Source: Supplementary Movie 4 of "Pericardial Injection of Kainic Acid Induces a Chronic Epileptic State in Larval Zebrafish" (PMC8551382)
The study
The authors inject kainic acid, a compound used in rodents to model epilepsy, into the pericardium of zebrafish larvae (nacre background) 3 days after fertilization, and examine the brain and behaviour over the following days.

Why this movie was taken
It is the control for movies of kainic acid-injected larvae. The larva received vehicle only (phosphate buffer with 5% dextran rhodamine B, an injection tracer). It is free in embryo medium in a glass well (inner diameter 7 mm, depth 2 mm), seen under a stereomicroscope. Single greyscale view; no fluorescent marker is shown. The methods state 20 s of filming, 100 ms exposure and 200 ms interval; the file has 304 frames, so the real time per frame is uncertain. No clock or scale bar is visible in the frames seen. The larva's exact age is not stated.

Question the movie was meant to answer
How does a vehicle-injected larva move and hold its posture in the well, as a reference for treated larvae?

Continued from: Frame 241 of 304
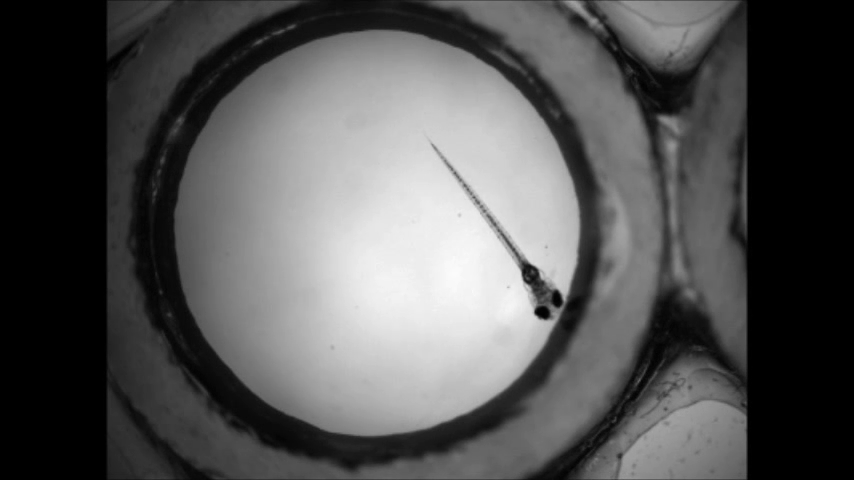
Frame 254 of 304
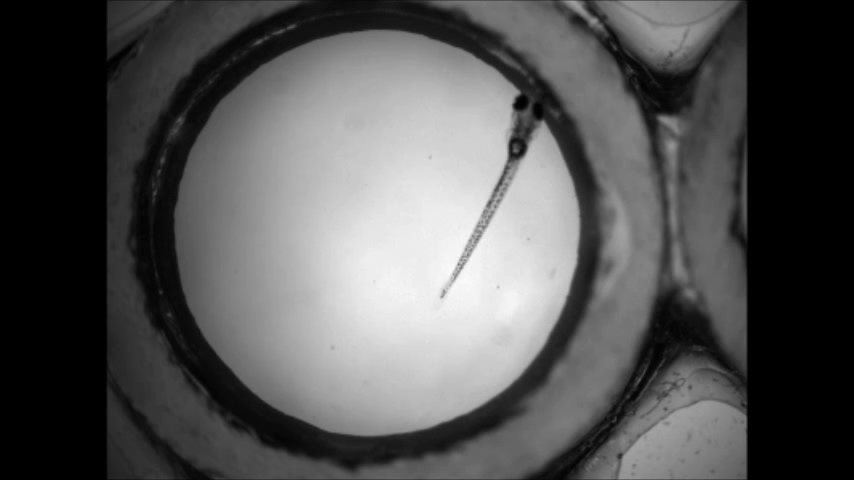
The larva's swim circuits end a pause of about 3.4 s with its strongest bout so far: it turns about 120° away from the wall it faced and crosses to another part of the wall, its head moving about 3.4 mm, nearly one body length. The turn comes first: the head swings about 40° near the glass, with pectoral fins extended and the trunk in an S-shape. Then the body arcs, the tail blurs and the head covers about 2 mm in roughly 0.2 s, still turning.

Descending drive was probably biased toward the inner side before stronger propulsion. In larval zebrafish generally, a Mauthner-type escape makes its first large bend within about 20 ms; here the turn spreads across successive images, favouring a large routine turn, though the images are too slow to exclude an escape. The trigger is unknown. The eyes are still converged as the turn begins.

The tail ends nearly straight with both eyes visible, so the bout is not clearly convulsive. The trunk looks wider, with its dark midline off centre, and the head sits to one side of the body axis, so the larva has probably ended with a modest roll. A nearby speck, probably the same one, shifts about 1 mm, fitting stronger stirring.

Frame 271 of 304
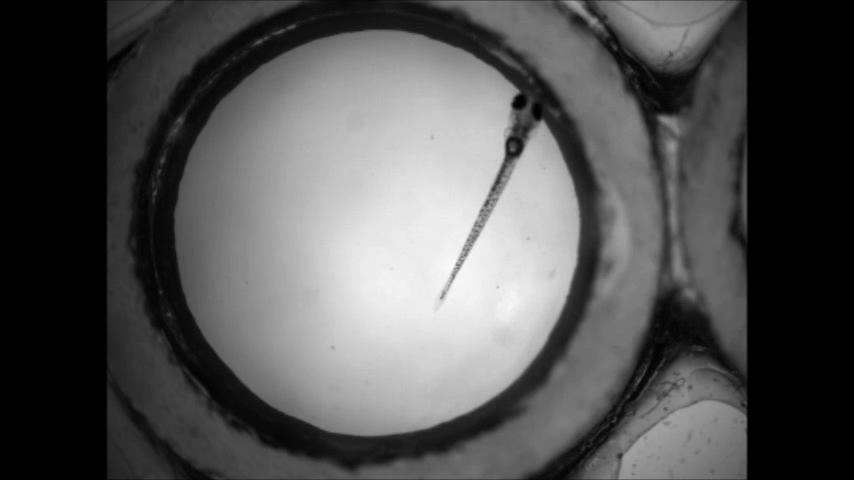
The larva's swim circuits fall silent straight after its strongest bout: for about 1.1 s there is no new beat, twitch or turn. The large turn therefore does not run on into repeated firing, which further argues against a convulsive start.

Its body still settles slightly. The swim bladder and tail shift by roughly 0.05 to 0.07 mm, mostly in the first 0.6 s, while the head, beside the wall, moves less. A dark line along one side of the front trunk also becomes clearer, so the trunk is probably still seen somewhat from the side. This fits passive carriage by leftover flow with a small change in roll, although slight muscle relaxation could add to it. Both eyes stay visible, so balance is broadly kept, but the larva has probably not yet levelled itself.

The mid-well speck drifts about 0.3 mm, over half of it early, then nearly stops. Such decay fits viscous damping of the flow stirred by the bout.

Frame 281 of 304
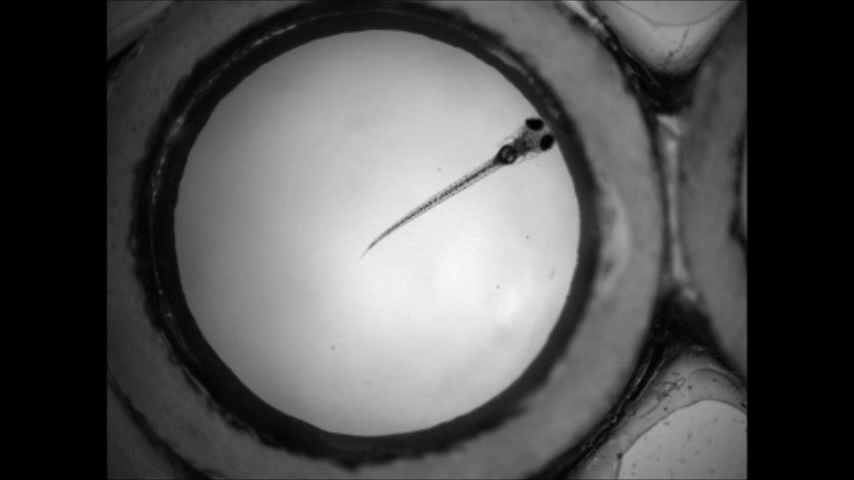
The larva's swim circuits fire again after about 1.2 s of rest, turning it about 30 to 35° until it faces the wall almost head-on. Mid-bout, most of the turn is done, the caudal tail is fanned by blur toward the inner side, and the snout is at or very near the glass. Descending drive was therefore probably biased to that side, and, as in the earlier pivot, the wall may have limited forward movement. The two eyes now look alike and sit evenly about the body axis, so the bout has probably also righted the earlier roll. The eyes are clearly converged.

This time the stop is not clean. The body straightens, backs off about 0.2 mm along its own axis, then advances about 0.3 mm within roughly 0.2 s as the tail tip bends slightly toward the same side. The backing is probably recoil or pectoral fin action; the advance is probably a weak second bout. Such close firing is new here, but both movements are small and both eyes stay visible, so convulsion remains unlikely.

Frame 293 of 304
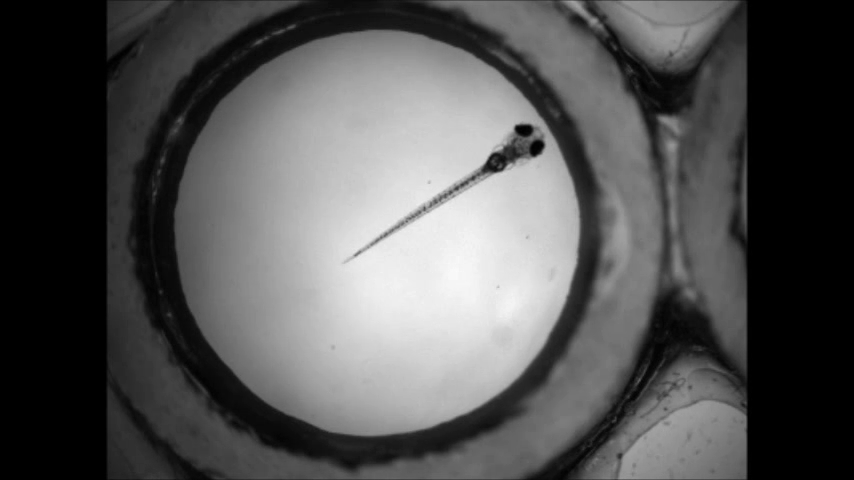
The larva's weak second movement ends here without another bout. Its bent tail straightens by the next distinct image, and for about the last 0.6 s no beat, twitch or turn follows. Trunk muscle drive has therefore probably fallen back below threshold, and the close firing noted before did not grow into a repetitive series. The eyes stay converged.

Meanwhile the body backs away from the wall by about 0.2 mm along its own axis, with no clear change in heading. Most of this comes within about 0.4 s, then it slows to a creep. A speck beside the trunk moves in a similar direction with the same slowing, so the larva is probably carried by water its tail pushed back or the wall deflected. Rebound or pectoral fin braking could contribute, and the larva may also drag the nearby water along. Passive flow may thus explain part of the earlier backing too. Both eyes stay visible and the tail rests straight, so control posture is regained.

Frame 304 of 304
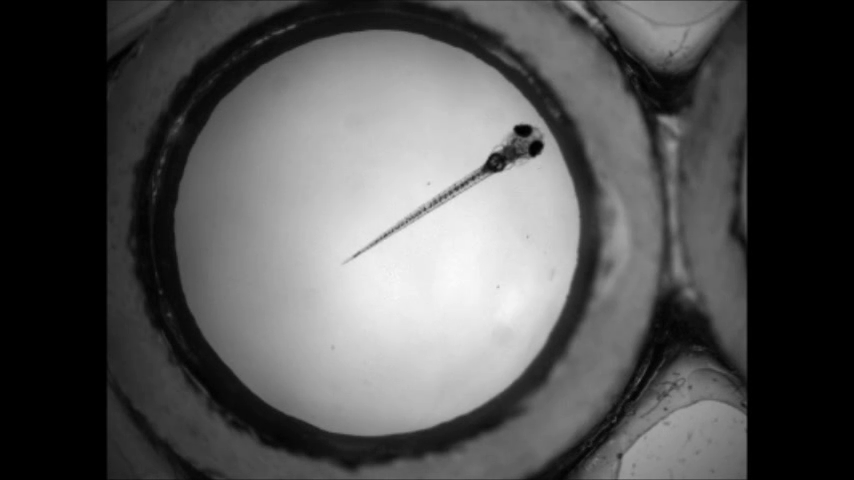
The larva's swim circuits stay silent to the end of the movie, about 1.3 s after the last movement, with no late bend, twitch or turn. The backward drift has almost died away: the tail tip and the speck beside the trunk both creep only about 0.02 to 0.03 mm in the same direction, which supports passive carriage by decaying flow. Both eyes stay visible and converged, and the tail rests straight, beside a wall that prompts no turn.

With each image stored three times, 304 frames hold about 101 images, or 20 s at 200 ms, matching the stated filming time. On that scale this control larva rested about 8 s, then made six clear bouts and one probable weak one in about 12 s, regaining a straight posture each time. Vehicle injection therefore leaves bout initiation, turning, eye movements and balance broadly working here. One larva of unknown age cannot set a normal bout rate, and behaviour alone cannot exclude subtle abnormal brain activity.

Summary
In zebrafish larvae generally, hindbrain commands start brief swim bouts, spinal circuits shape the tail beats, and the body rests straight in between. Larvae are unstable when still, and otolith-driven reflexes keep them upright (PMC10006170, PMC13678715). Each image is stored three times, so at the stated 200 ms interval one frame is about 67 ms.

This larva rested beside the wall for about 8 s, making one joint eye movement at about 4.5 s. It then made three bouts at about 8, 9 and 10.5 s, turning along the wall; with the first, gaze swung back toward the turn. After a pause of about 2.4 s it pivoted toward the wall at about 13 s, and its eyes converged. It rested about 3.4 s, then turned roughly 120° and crossed to another part of the wall at about 16.5 s, probably ending with a modest roll. A sixth bout at about 18 s righted it, followed by a probable weak one. The last second held only fading passive drift. No bout ran on into repetitive firing.

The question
The movie answers the question partly. It shows clearly that this vehicle-injected larva rests with a straight tail and both eyes visible (frames 1, 98, 175, 241, 304), starts bouts without any visible trigger, and regains a straight posture after each bout (frames 136, 143, 158, 200, 254, 281). Pauses between clear bouts lasted from about 1 s to over 3 s, after an opening rest of about 8 s. There was no sustained contraction, clear loss of balance or convulsive series. An exactly level posture is not shown: the wall-side eye looks narrower for much of the movie, and a roll is likely after the strongest bout (frames 254 to 271). Contact with glass may also have propped the larva up. Tail-beat frequency, escape performance and a normal bout rate remain unknown, because the images are too slow and only one larva of unknown age was filmed for about 20 s.

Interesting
The larva's first three turns went to the same side, the next two to the other, and the sixth back. In other work larvae chain turns to one side for several bouts under a hindbrain turning region (PMC4841782). I have low confidence here, since the wall could have steered the turns. Longer tracking in a large, uniform arena, with hindbrain calcium imaging in restrained larvae, would test it.

The eyes moved in two ways. They turned together by about 20° during trunk rest (before frame 85) and back with the first bout, probably saccades, the second coupled to the turn. From the pivot (frames 194 to 196) they converged, and the angle between them was about 50° wherever both could be measured up to the end. Convergence marks the start of hunts in other work (PMC7618497) but also occurs without prey (PMC7561354). I am confident of the movements, less so of their cause; head tilt may add to the apparent convergence. High-speed eye and tail tracking, with and without a prey-like target, would test it, and could reveal subtle kainic acid effects.

The larva stayed near the wall, even facing it for over 3 s with its eyes converged (frames 197 to 247). This could be edge preference, a target or reflection at the glass, or confinement in a well only about two body lengths wide. My confidence is low. Larger wells, tested in light and dark, would separate these.

